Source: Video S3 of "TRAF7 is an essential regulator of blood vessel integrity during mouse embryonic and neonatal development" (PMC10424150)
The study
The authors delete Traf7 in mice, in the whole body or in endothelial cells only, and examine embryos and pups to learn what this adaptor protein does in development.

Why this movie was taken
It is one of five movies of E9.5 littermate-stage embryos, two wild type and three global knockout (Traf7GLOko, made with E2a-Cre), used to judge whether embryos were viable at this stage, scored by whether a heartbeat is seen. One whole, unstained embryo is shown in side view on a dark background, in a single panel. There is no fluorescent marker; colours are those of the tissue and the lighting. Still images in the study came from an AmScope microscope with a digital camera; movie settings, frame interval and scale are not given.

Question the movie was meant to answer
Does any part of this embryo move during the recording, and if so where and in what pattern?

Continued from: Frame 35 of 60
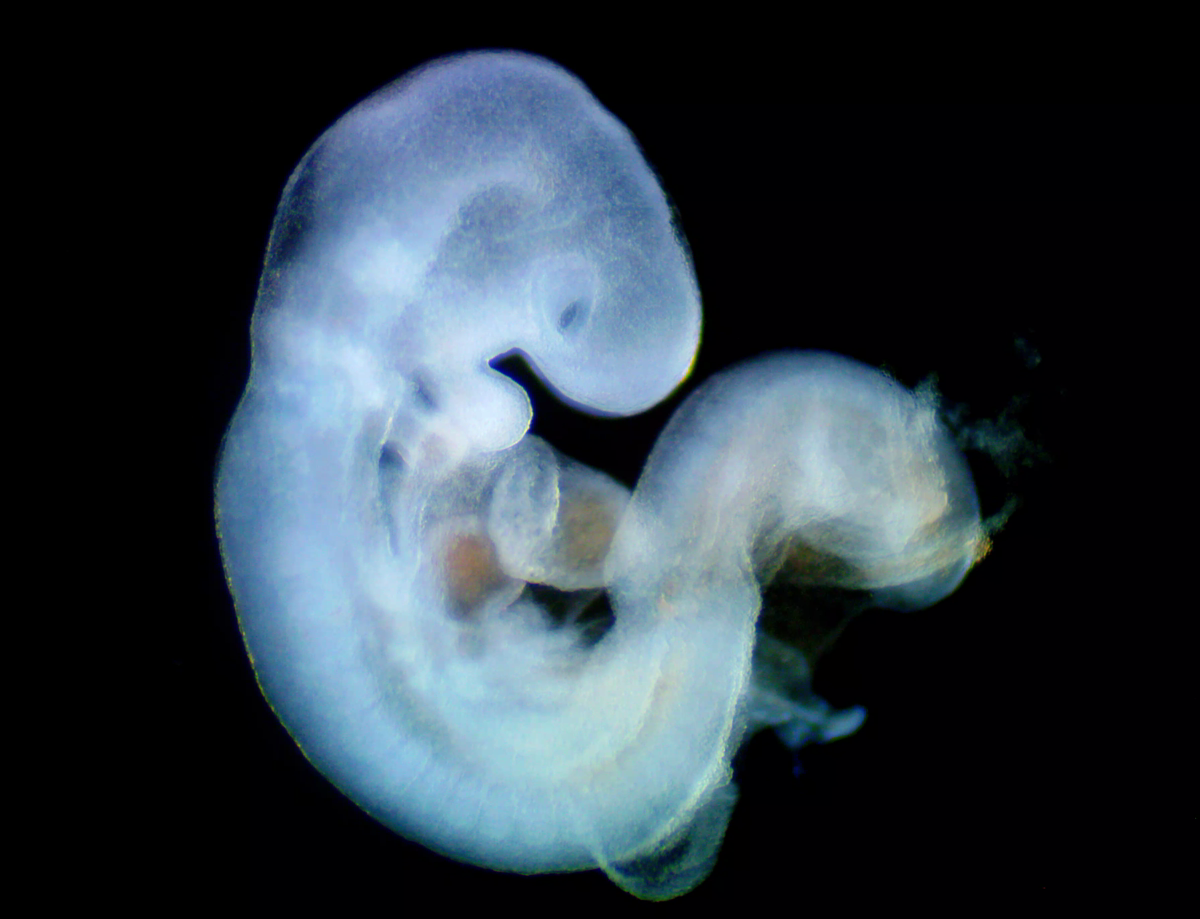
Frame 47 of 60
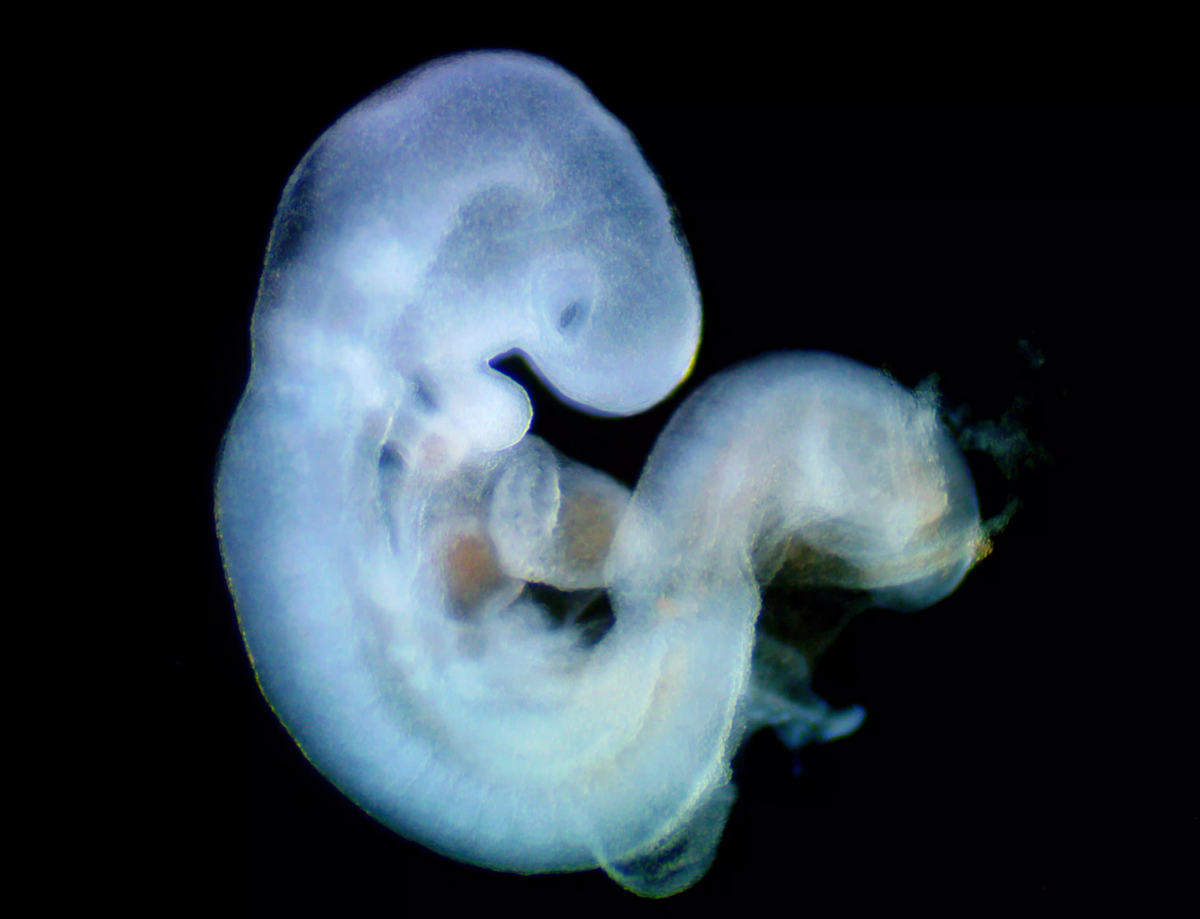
The heart is still beating, with three more fillings around frames 38, 41 to 42 and 45 to 46. Frame 47 shows the ventricle drawing in once more, its blood paler and the atrial blood reddened. The outward travel of the ventricle's lower wall is about the same as a dozen beats ago or only slightly less, so the contraction is not failing over this recording.

The blood patch behind the first arch is clearly redder than at the start, and the one nearer the trunk at the tail crossing has become compact and strong while its tail-side neighbour has disappeared. Surrounding tissue keeps its tint, so this is probably red cells collecting rather than a change of lighting. Small vessels that gain blood steadily while the heart beats could be filling slowly or draining poorly, perhaps because the yolk sac circuit was cut at dissection.

Blood in the chambers together with repeated wall motion fits a heart that is pumping at least a little. It does not show the output, and it does not tell what TRAF7 loss has done.

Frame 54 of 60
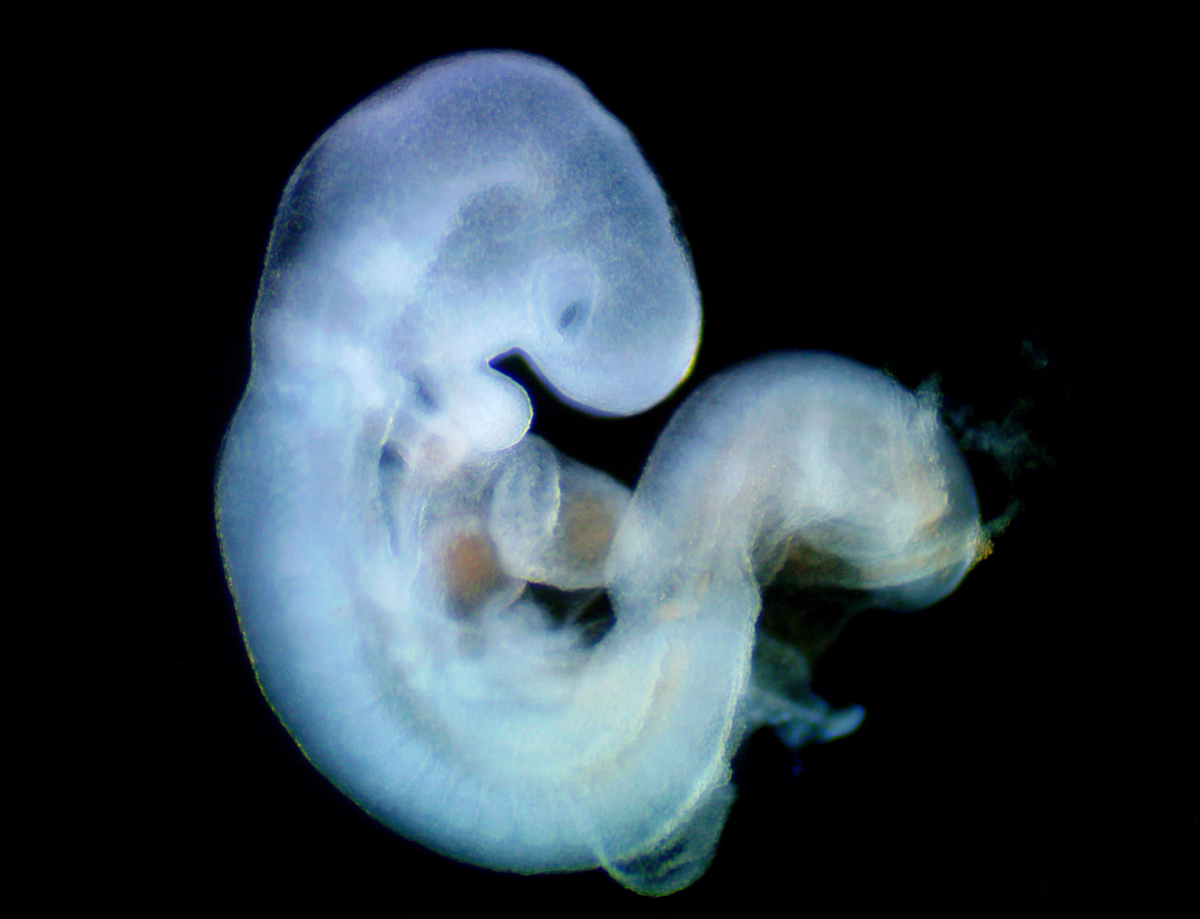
The heart completes two more fillings, at frames 49 and 53, and by frame 54 the ventricle is drawing in again. The lower wall rises and the ventricular blood pales within a single frame, while the atrial blood turns from dull to bright red. The head, arch and somites stay still. Atrium and ventricle both take part, in opposition, so this is not an isolated atrial twitch with a passive ventricle. In embryonic hearts generally, inflow muscle paces fastest and leads each beat, but these frames are too sparse within a beat to show the lead.

Where the tail crosses the trunk, the compact blood patch is flattening and spreading sideways, and a streak has appeared on the far side, pointing back toward the tail. Together with the earlier creep toward the trunk, this looks like red cells rounding a bend in a small vessel. The advance is slow and shows no step with each beat, so it is not a measure of effective circulation.

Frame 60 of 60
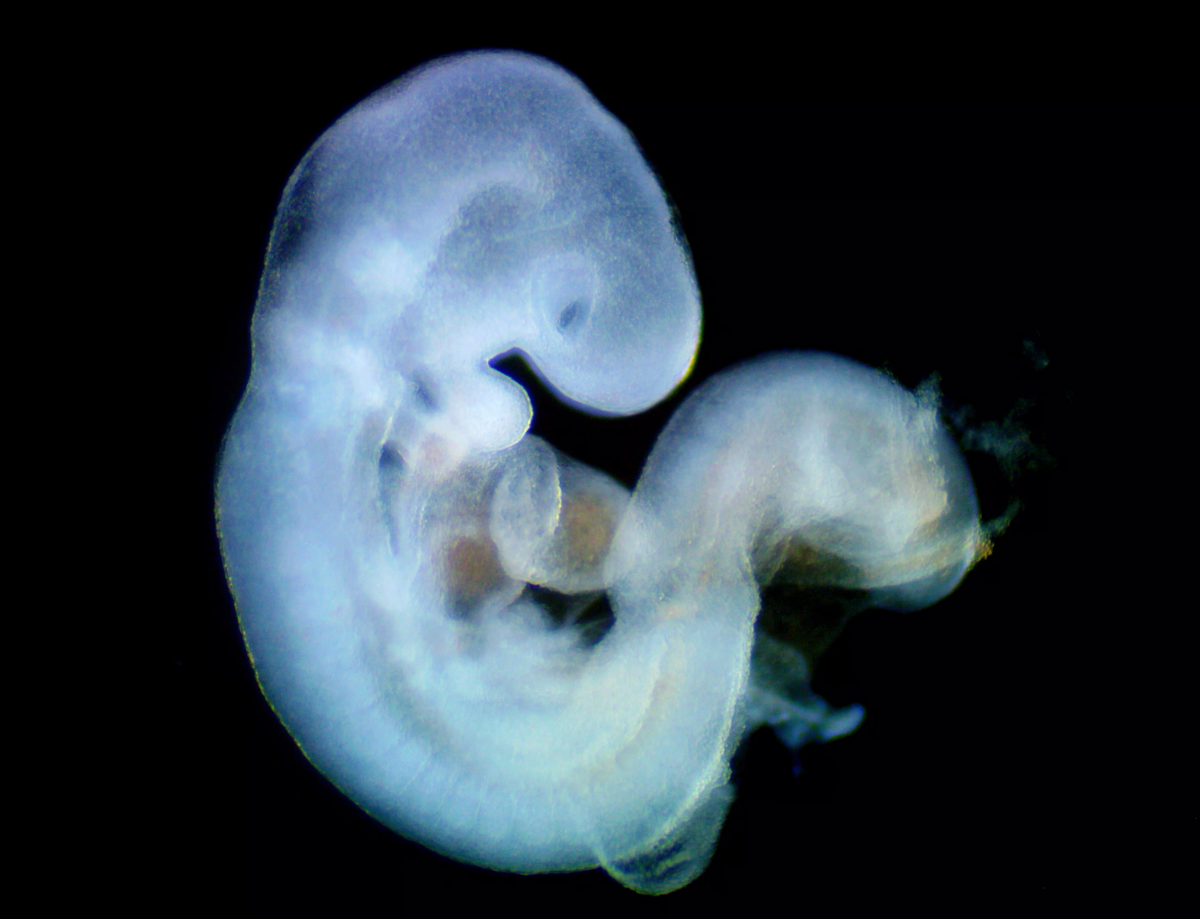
The heart is beating, and ends the movie with two more fillings, at frames 57 and 60. Between frames 58 and 60 the atrial blood goes from its reddest to dull while the ventricle's lower wall swings outward and its blood deepens, so the ventricle is fullest when the atrium is dullest. That repeated opposition fits blood passing from atrium to ventricle as the ventricle relaxes. The rest of the embryo stays still.

Over the whole movie the ventricle fills 16 times at intervals of about three to five frames, so the rhythm is regular as far as this sampling can tell. Spontaneous firing and coordinated shortening of the heart muscle are therefore still working. By the heartbeat criterion this embryo is alive. The strokes look shallow, but this side view does not measure output, and cooling or dissection could affect them as much as TRAF7 loss.

The blood streak at the tail crossing lengthens toward the tail as the patch beside it fades. It does not brighten and fade with the beat, so it fits slow movement of red cells rather than a pressure pulse.

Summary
At E9.5, a mouse embryo increasingly depends on its tubular, looped heart. Pacemaking inflow muscle normally starts each beat, and contraction passes from atrium to ventricle to outflow, moving primitive red cells. This embryo, probably lacking TRAF7, has turned, formed somites and filled its heart with blood.

The heart beats throughout. The ventricle fills 16 times in 60 frames, about once every 3.75 frames: its lower wall bows outward and its blood deepens (frames 4, 8, 11, 15 and so on to 57 and 60), then the wall draws in and the blood pales. The atrial blood changes in the opposite sense, reddest when the ventricle is drawn in and dull when it is full, while its outline hardly changes. The likeliest reading is that the atrium fills while the ventricle contracts and passes blood on as it relaxes. The strokes are shallow, typically about 3% of the ventricle's height and up to 6%, and no chamber empties, but they persist to the end. The head and trunk hold still, while a torn membrane beside the trunk slowly draws inward without pulsing.

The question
Yes: the heart moves, with a regular repeating beat, while the head, somites and trunk do not. Atrium and ventricle alternate. Each beat is sampled by only three to five frames, so the chamber order cannot be timed, and without a frame interval the rate cannot be given. The other four movies of the series also show rhythmic motion centred on the heart, of broadly similar strength but about every six frames, so this embryo's beat is neither absent nor evidently slow if the frame intervals match. Mouse hearts at E9.25 kept at 37 °C beat about 1.5 to 2 times a second (PMC7403774). The membrane shows a second, different motion, a smooth one-way drift, probably passive. By the heartbeat criterion this embryo was alive, but the movie does not measure circulation or show any effect of TRAF7 loss.

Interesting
1. Red cells appear to move slowly where the tail crosses the trunk. A patch on the tail side creeps toward the trunk and fades (frames 10 to 40), a patch nearer the trunk strengthens (25 to 49), then flattens as a streak lengthens back toward the tail (49 to 60). The path resembles a bend in a small vessel, and the movement does not pulse with the heart. Confidence is moderate for the movement and low for the vessel, since seepage or drainage is possible. Tracking labelled red cells with endothelium stained for PECAM1 would separate these.

2. The blood patch behind the first arch reddens steadily over the whole movie while neighbouring tissue keeps its tint. Blood may be collecting in arch vessels because the yolk sac circuit was opened or because output is low. Confidence is moderate for the reddening and low for its cause. Comparing littermates of known genotype with the yolk sac left attached would test this.

3. Atrial tint changes strongly although the pool's outline does not. The chamber may be filling toward and away from the viewer, or overlying tissue may hide its edge. Fast optical sectioning with calcium imaging, in warmed embryos, would show volume and conduction order.

4. The torn membrane retracts steadily, probably by elastic recoil, fluid loss or settling; active contraction is less likely. I am confident of the drift, not its cause. Repeating it with the heart stopped or with myosin inhibited would separate these.

